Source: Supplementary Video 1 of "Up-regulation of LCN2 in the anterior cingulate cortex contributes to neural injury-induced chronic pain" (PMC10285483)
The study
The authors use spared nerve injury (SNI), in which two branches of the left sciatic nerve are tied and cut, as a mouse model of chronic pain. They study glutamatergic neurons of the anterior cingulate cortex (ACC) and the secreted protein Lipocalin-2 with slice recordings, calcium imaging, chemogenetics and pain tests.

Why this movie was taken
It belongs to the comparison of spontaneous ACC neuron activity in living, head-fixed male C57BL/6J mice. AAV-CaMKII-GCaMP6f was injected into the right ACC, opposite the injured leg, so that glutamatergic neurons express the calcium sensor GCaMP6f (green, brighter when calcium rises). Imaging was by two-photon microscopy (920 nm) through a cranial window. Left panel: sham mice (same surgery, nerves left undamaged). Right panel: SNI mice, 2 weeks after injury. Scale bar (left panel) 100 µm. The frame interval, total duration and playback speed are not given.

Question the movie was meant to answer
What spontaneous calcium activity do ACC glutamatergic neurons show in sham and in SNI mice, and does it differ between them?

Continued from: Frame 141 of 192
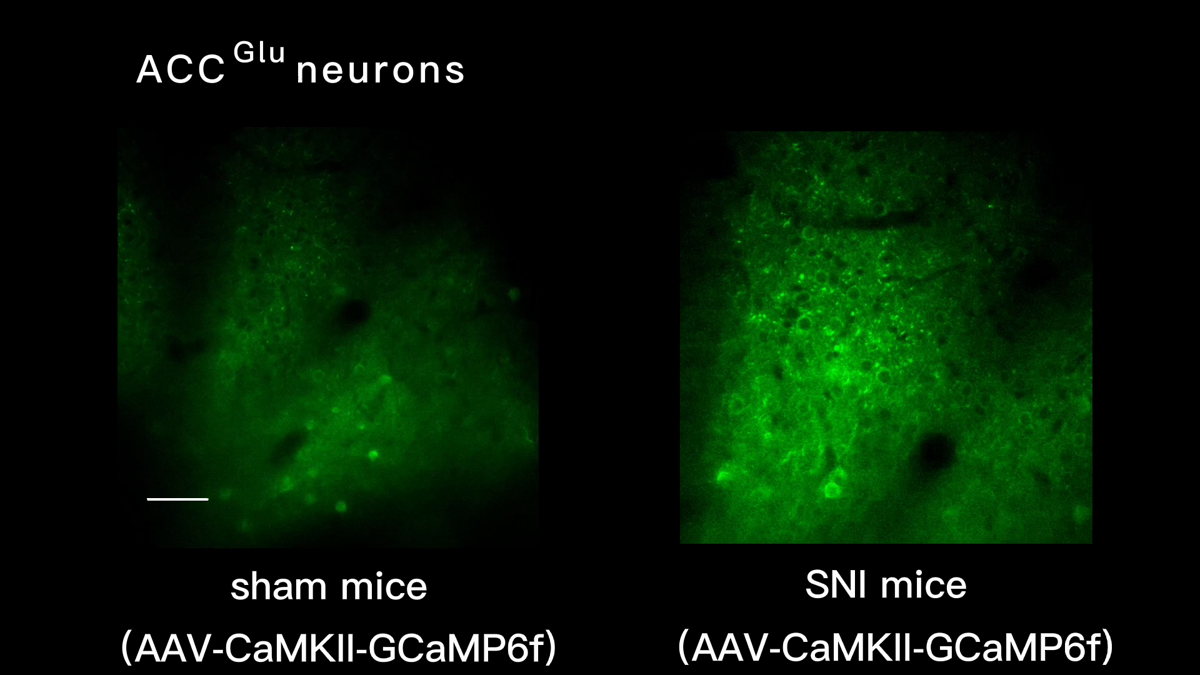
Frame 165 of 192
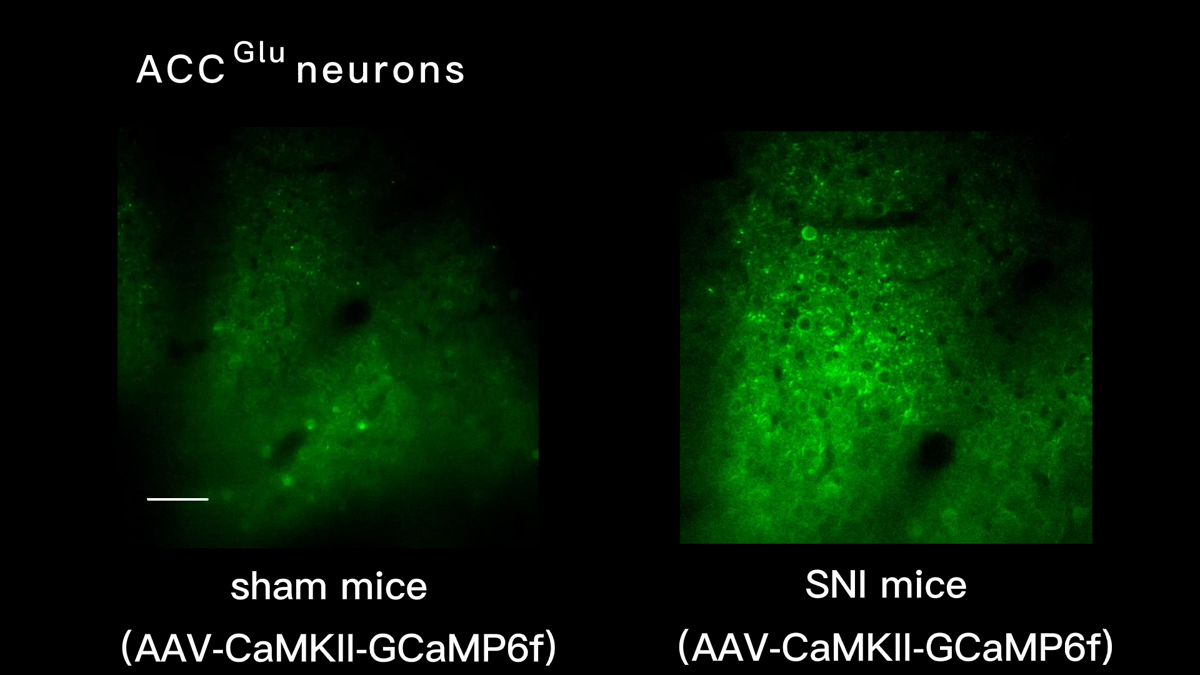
The horizontal-vessel neuron in SNI cortex runs through repeated bursts while its neighbours take short turns. The deep soma and its adjoining ring go dark first. The horizontal-vessel soma then fires two filled-looking bursts, falling to a faint ring in between, and after a gap two smaller loads in which its dark nucleus stays visible, before fading and faintly brightening now. Around these, an irregular soma lights beyond the horizontal vessel, then an edge soma, then the cell below the round vessel with the near-side cell, and later the tapered cell with the edge soma again. Resting rings keep their pattern, so calcium entry and clearance explain this sequence. Recurrent input or raised intrinsic excitability could both drive such repetition.

Sham neurons produce one of their fullest runs. Cells bordering the lower vessel flare amid brighter neuropil; then one of the pair above it fills so strongly that its radiating dendrites load too, with bright cells near the upper vessel and on the far flank, and a lower-vessel cell stays active afterwards. Vessel outline and texture change in the peak images, so depth contributes. Several cells remain weakly loaded. Dendrite-filling bursts are therefore not unique to SNI, whose activity is now concentrated in one repeatedly bursting cell.

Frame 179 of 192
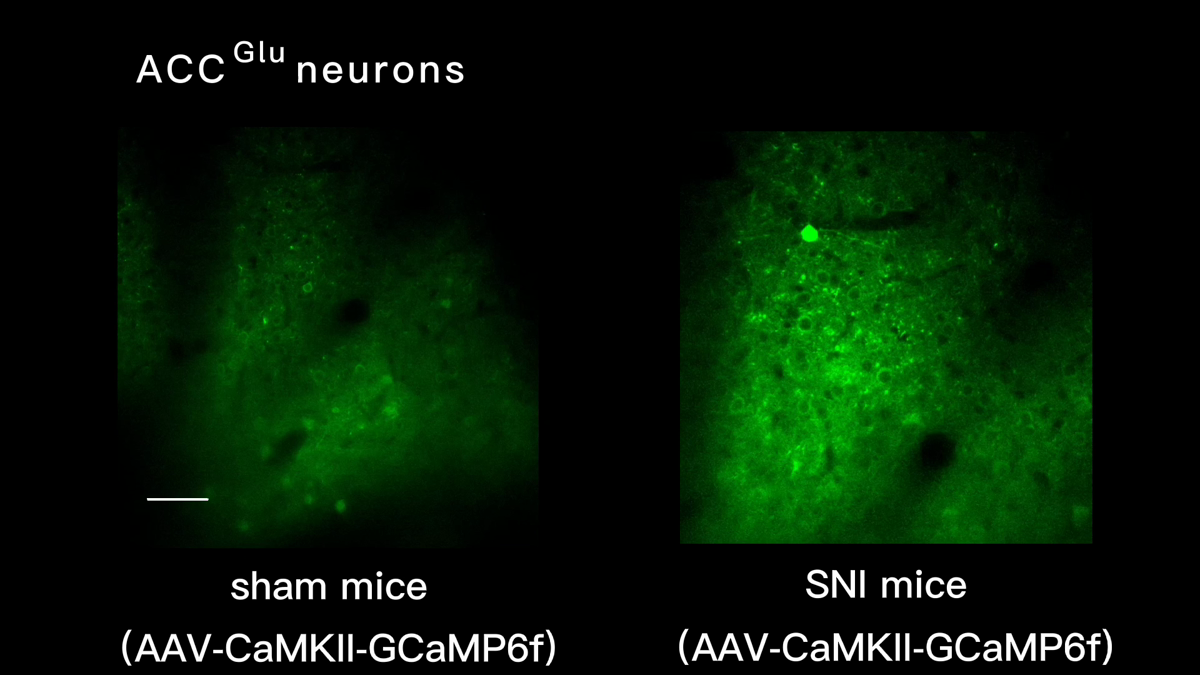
The horizontal-vessel neuron in SNI cortex builds its modest activity into a filled-looking burst, falls to a faint ring, disappears, then bursts again. In the last flare, thin neurites beside the vessel also light, probably carrying calcium from back-propagating spikes or synaptic input. Major vessels and central rings stay put while its ring vanishes, so no focal shift is needed: GCaMP6f is dim at low calcium, and clearance may suffice.

Other SNI neurons take turns. The edge soma beyond the round vessel flares twice while the horizontal-vessel soma is weaker, whereas the near-side cell lights in both phases, so simple mutual exclusion does not fit. A central resting-ring neuron briefly loads its cytoplasm and fine processes, then subsides, clear evidence of local calcium entry.

Sham activity also swells into four bright cells around the vessels, narrows to one, then becomes weak and scattered. SNI again has the brightest single soma, but not continuously broader recruitment.

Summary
ACC glutamatergic neurons fire in bursts. Spiking opens calcium channels, GCaMP6f brightens, and the signal falls as calcium is cleared. In both animals activity was sparse and rotating, with no sign of the whole network rising together; most transients filled only one distinct image. In SNI cortex, the horizontal-vessel soma was the main repeat burster from the start, strongly loaded in about a quarter of the distinct images (frames 2 to 179). The deep soma burst strongly from frame 3 to 88 and only weakly later (frame 141). A central neuron filled with its dendrites near frame 100. Sham neurons also had a dominant repeater, bright in about a fifth of images, plus multi-cell episodes (frames 6–7, 79, 125, 149–156, 173) and near-silent spells (frame 84). The SNI field slipped to another depth and slid sideways between frames 71 and 90, then returned; the sham plane shifted briefly at several fuller episodes (frames 6, 125, 154–155, probably 79 and 103). True times are unknown, images are repeated unevenly, and both panels freeze after about frame 179.

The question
The movie answers partly. Both animals show spontaneous, mostly asynchronous somatic transients, with occasional co-active groups. Outside frames 71–90, a count allowing for cell size gives similar numbers of events per image (about 2.5 in SNI, 2.8 in sham). SNI differs in having more of the very large events and in concentrating them in fewer cells. That fits raised burst firing after injury, but display saturation, larger-looking SNI somata (the scale bar is only on the sham panel), expression and window clarity could contribute. Apparent broad recruitment in SNI at frames 71–90 comes with the depth change. One field per group cannot settle rate. Other work does find higher spontaneous ACC pyramidal activity after SNI, about twofold in calcium imaging [PMC5919951] and in firing rate [PMC8800281]. Per-cell ΔF/F across animals is needed.

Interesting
First, five SNI cells make about three-fifths of its strong events, against under half for the top five in sham. This could reflect highly excitable cells or strong selective input. I am fairly sure of the repeats. The deep and horizontal-vessel somata burst together about as often as chance predicts, so they do not exclude each other. Long recordings of the same cells before and after SNI, followed by targeted patching, would test it.

Second, some cells recur together: the two SNI cells bordering the round vessel, twice with an edge soma (frames 11, 21, 131), and the sham pair above the lower vessel (frames 44, 103, 132). The SNI group lit in an unchanged plane; the sham pairing weakens when images with depth shifts are left out. Confidence is low. Motion-corrected correlations against shuffled data and single-cell optogenetic stimulation would test this.

Third, large bursts sometimes load neurites in both animals (SNI frames 100, 133, 179; sham frames 154–155), suggesting that back-propagating spikes or synaptic input reach dendrites, which could promote plasticity. Confidence is moderate that calcium rises, low on mechanism. Fast volumetric dendritic imaging with NMDA-receptor block could separate these.

